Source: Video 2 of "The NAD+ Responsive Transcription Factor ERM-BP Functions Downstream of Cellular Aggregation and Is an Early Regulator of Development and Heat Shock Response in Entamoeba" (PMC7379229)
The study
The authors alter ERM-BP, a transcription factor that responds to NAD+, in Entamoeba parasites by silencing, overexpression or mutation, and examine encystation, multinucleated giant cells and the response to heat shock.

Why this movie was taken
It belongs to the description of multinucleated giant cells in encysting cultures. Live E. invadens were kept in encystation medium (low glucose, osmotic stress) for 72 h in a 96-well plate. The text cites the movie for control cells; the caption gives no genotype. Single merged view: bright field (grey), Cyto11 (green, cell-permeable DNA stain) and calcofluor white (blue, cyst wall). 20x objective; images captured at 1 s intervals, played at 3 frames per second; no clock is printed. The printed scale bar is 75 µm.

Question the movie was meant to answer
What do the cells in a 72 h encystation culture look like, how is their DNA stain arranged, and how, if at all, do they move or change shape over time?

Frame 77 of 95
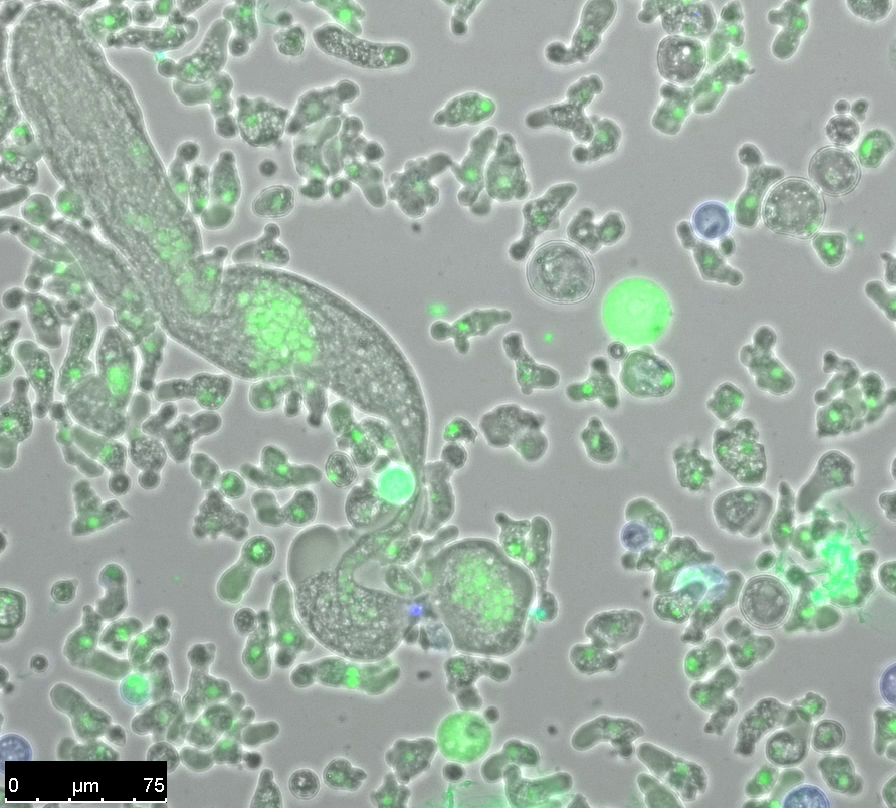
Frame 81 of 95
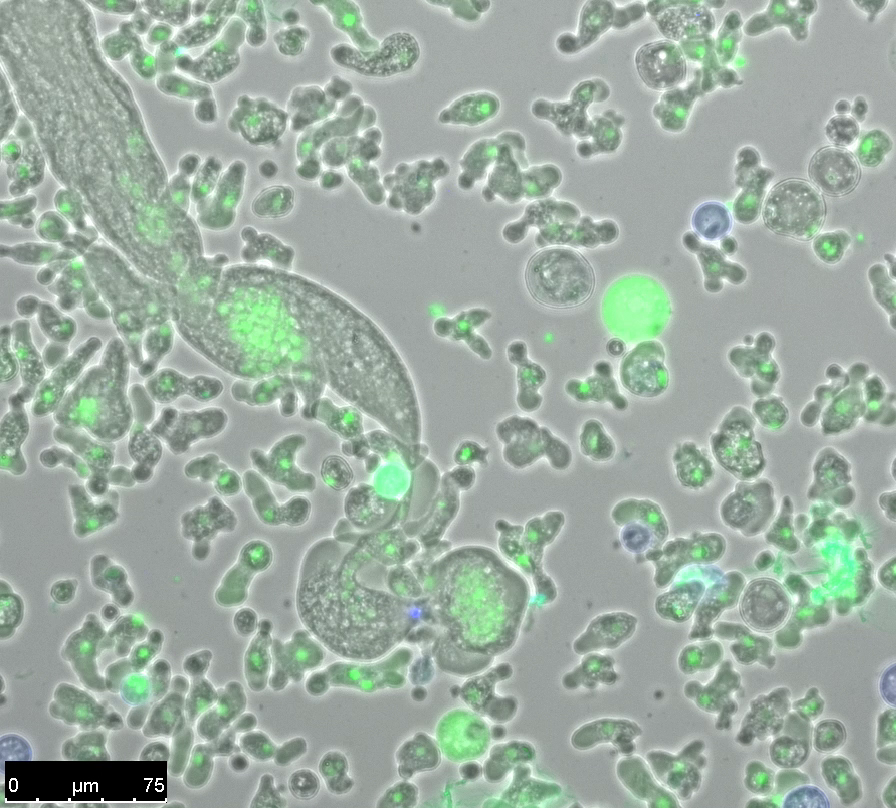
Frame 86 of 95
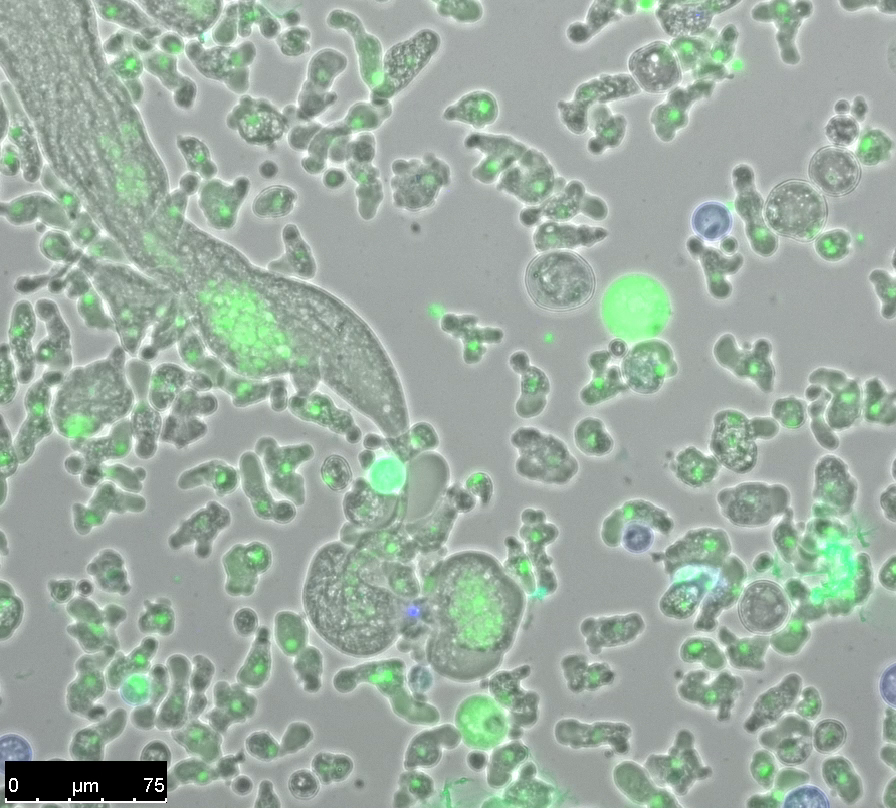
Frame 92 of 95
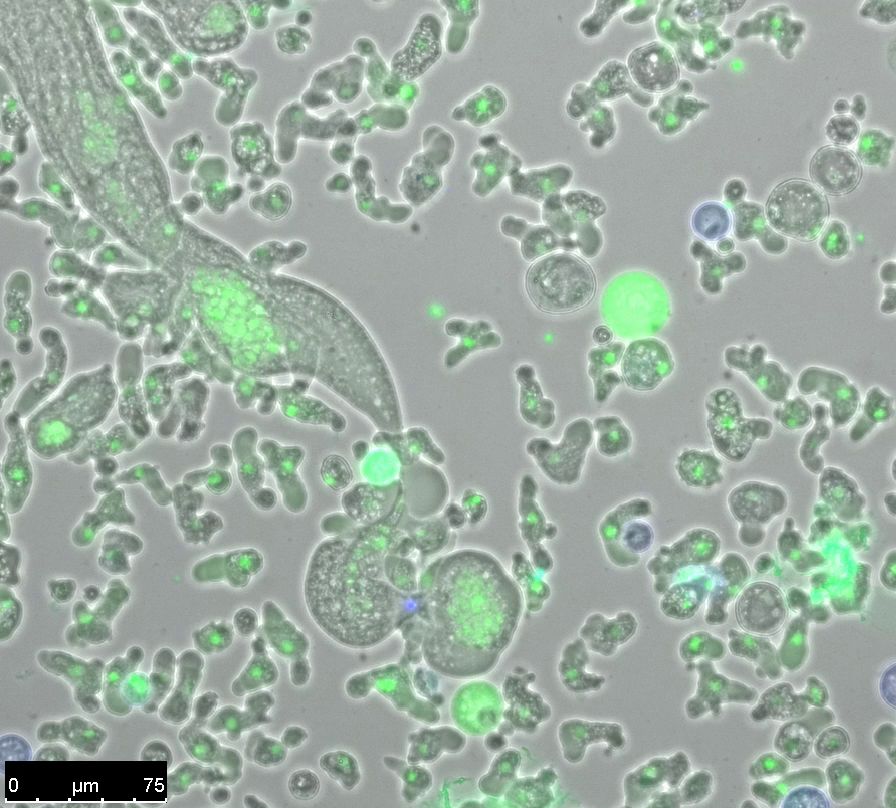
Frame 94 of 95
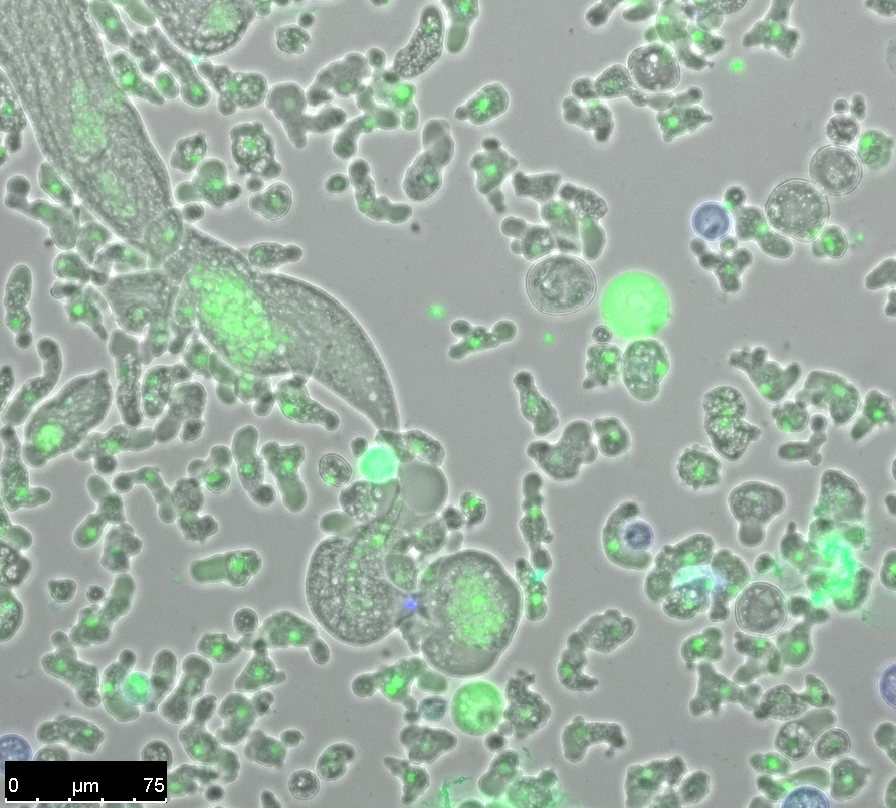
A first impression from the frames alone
One clear compartment collapses as another inflates across the strap, as if hydraulically coupled. Seen: the large granule-free bulge on one side of the strap is full-sized at frames 75-78, shrinks to a crescent at 80-81 and is gone or granular by 83. The clear lobe on the opposite side opens at 80-81 and swells to a smooth round body by 91-94. The overlap of a few seconds coincides with the apparent neck break. Inference: if both belong to the rear body, fluid may have moved from one weak patch of cortex to another when the neck gave way. The earlier notes treated the two lobes separately. Alternative: the second lobe belongs to the amoeba lying beside the neck and the timing is coincidence.

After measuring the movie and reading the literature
Clear bulges swap as a giant amoeba tears
In one giant amoeba that is stretching itself apart, a clear bulge on the trailing body drains and, about five seconds into that, another opens near the thinning neck; this fits pressure-driven blebbing already known in amoebae, but transfer of fluid between the two was not tested.

Fluid transfer between the two bulges could not be tested: it needs a membrane dye and a soluble reporter. What follows concerns one event in one giant cell.

A wild-type giant amoeba (the field of Fig 2B, lower row) crawls out of frame and draws a thin neck past a brightly stained sphere, leaving a granular trailing body on which clear, granule-free bulges come and go.

The reported sequence is there. The older bulge peaks near 460 µm² at frames 73-74, is down 31% by frame 78 and gone by 85. The new one is first measurable at frame 80 and reaches 368 µm² at 84, with the same shape at three thresholds. The timing in the note is off: draining starts about five seconds before the new bulge appears, and 58% of the old area is lost by frame 80. The two areas do not sum to a constant, and the new bulge shrinks by a third at frames 86-90 before partly recovering.

The best support for coupling is the outline of the trailing body. Granules do enter the old bulge, but the outline also retracts, fastest while the new bulge grows. From frame 79 to 83 the outline loses 324 µm² and the new bulge gains 323. That window was picked after seeing the traces, and total outline loss is about twice the new bulge, so the match is suggestive only.

Ownership favours the strap: the small amoeba beside the neck has its own bright edge and moves away while the bulge stays. Continuity of strap and trailing body is inferred. The new bulge opens as the granular tail tip pulls off a pale band, so release of the neck could be enough; whether the neck broke is unclear.

Coincidence remains open. In this body an older bulge was losing area at 3 of 4 openings, but draining fills about half the time, so chance would give this about three times in ten. The first bulge had no visible donor, and another bulge opened on the adjacent body within a second or two. Video 1 shows none by eye (0 of 1); its automatic count did not run.

The source passages do not describe it. The nearest paper opened, PMC9337749, already reports pressure coupling between blebs in E. histolytica; PMC6079502 reports E. invadens giant cells tearing apart. What remains new is the setting. I read it as serial pressure-driven blebbing in a tearing giant cell, with hydraulic exchange possible but unproven.

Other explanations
1. Coincidence of independently timed blebs (about 0.3). For: draining occupies roughly half of f42-94, so 3 or more of 4 openings falling in it has a chance of about 0.3 (hand arithmetic, binomial with p = 0.5); D opens at about the same second next door. Against: the rates at f80-83.
2. Neck release as the main trigger (about 0.3, can overlap with the main explanation). For: the granular tail tip ends and C opens at f79-80; a smooth pale band is already at C's position at f74-79. Against: a thin strand still runs past the sphere, so a full break is not established; C outgrows the band.
3. C belongs to the small amoeba beside the neck (about 0.07). Against: separate bright edge, and that amoeba leaves. No membrane dye, so ownership is not proven.
4. Well-wide osmotic or shear change (about 0.05). For: D. Against: most neighbours show no synchronous lobe by eye; not counted.
5. Focus or segmentation artefact (about 0.03). Against: three thresholds agree, neighbours stay in focus.

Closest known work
Nearest, PMC9337749 (opened in part): bleb review. It states that in E. histolytica and L929 cells inflating one bleb reduces later blebs globally, indicating rapid pressure equilibration (citing Tinevez 2009, Maugis 2010), and that blebbing cells keep volume by retracting elsewhere. Same: pressure-coupled blebs in the same genus. Differs: no dividing multinucleate giant cell in the passages read. The original Maugis paper was searched for and not found, so it is known here only through the review.
PMC6079502 (opened in part): E. invadens giant cells tear by cytofission, keep cytoplasmic bridges, and trophozoites converge on them. Same cell and tearing; keyword searches for bleb and hyaline gave no passage.
PMC5532237 (not opened, abstract): Dictyostelium blebs prefer concave sites. PMC9986612 (not opened, abstract): pressure-driven locomotion in Amoeba proteus.
Left as new: only the setting, successive large clear lobes on the trailing part of a giant cell drawing out a neck, seen in 1 cell.

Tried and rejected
Pure refilling with a fixed outline: rejected, the outline retracts. Strict area conservation between B and C: rejected. The first two outline tracings caught neighbouring amoebae (a check before f78) and were not used; the third was checked on overlays. A clear patch between strap and body rises to 113 at f78 and is lost by f86; ownership unclear, left out, though it could be another donor. D's automatic area mixes clear and granular cytoplasm, so only its opening time by eye is used. Lag correlation and Video 1 count did not run.

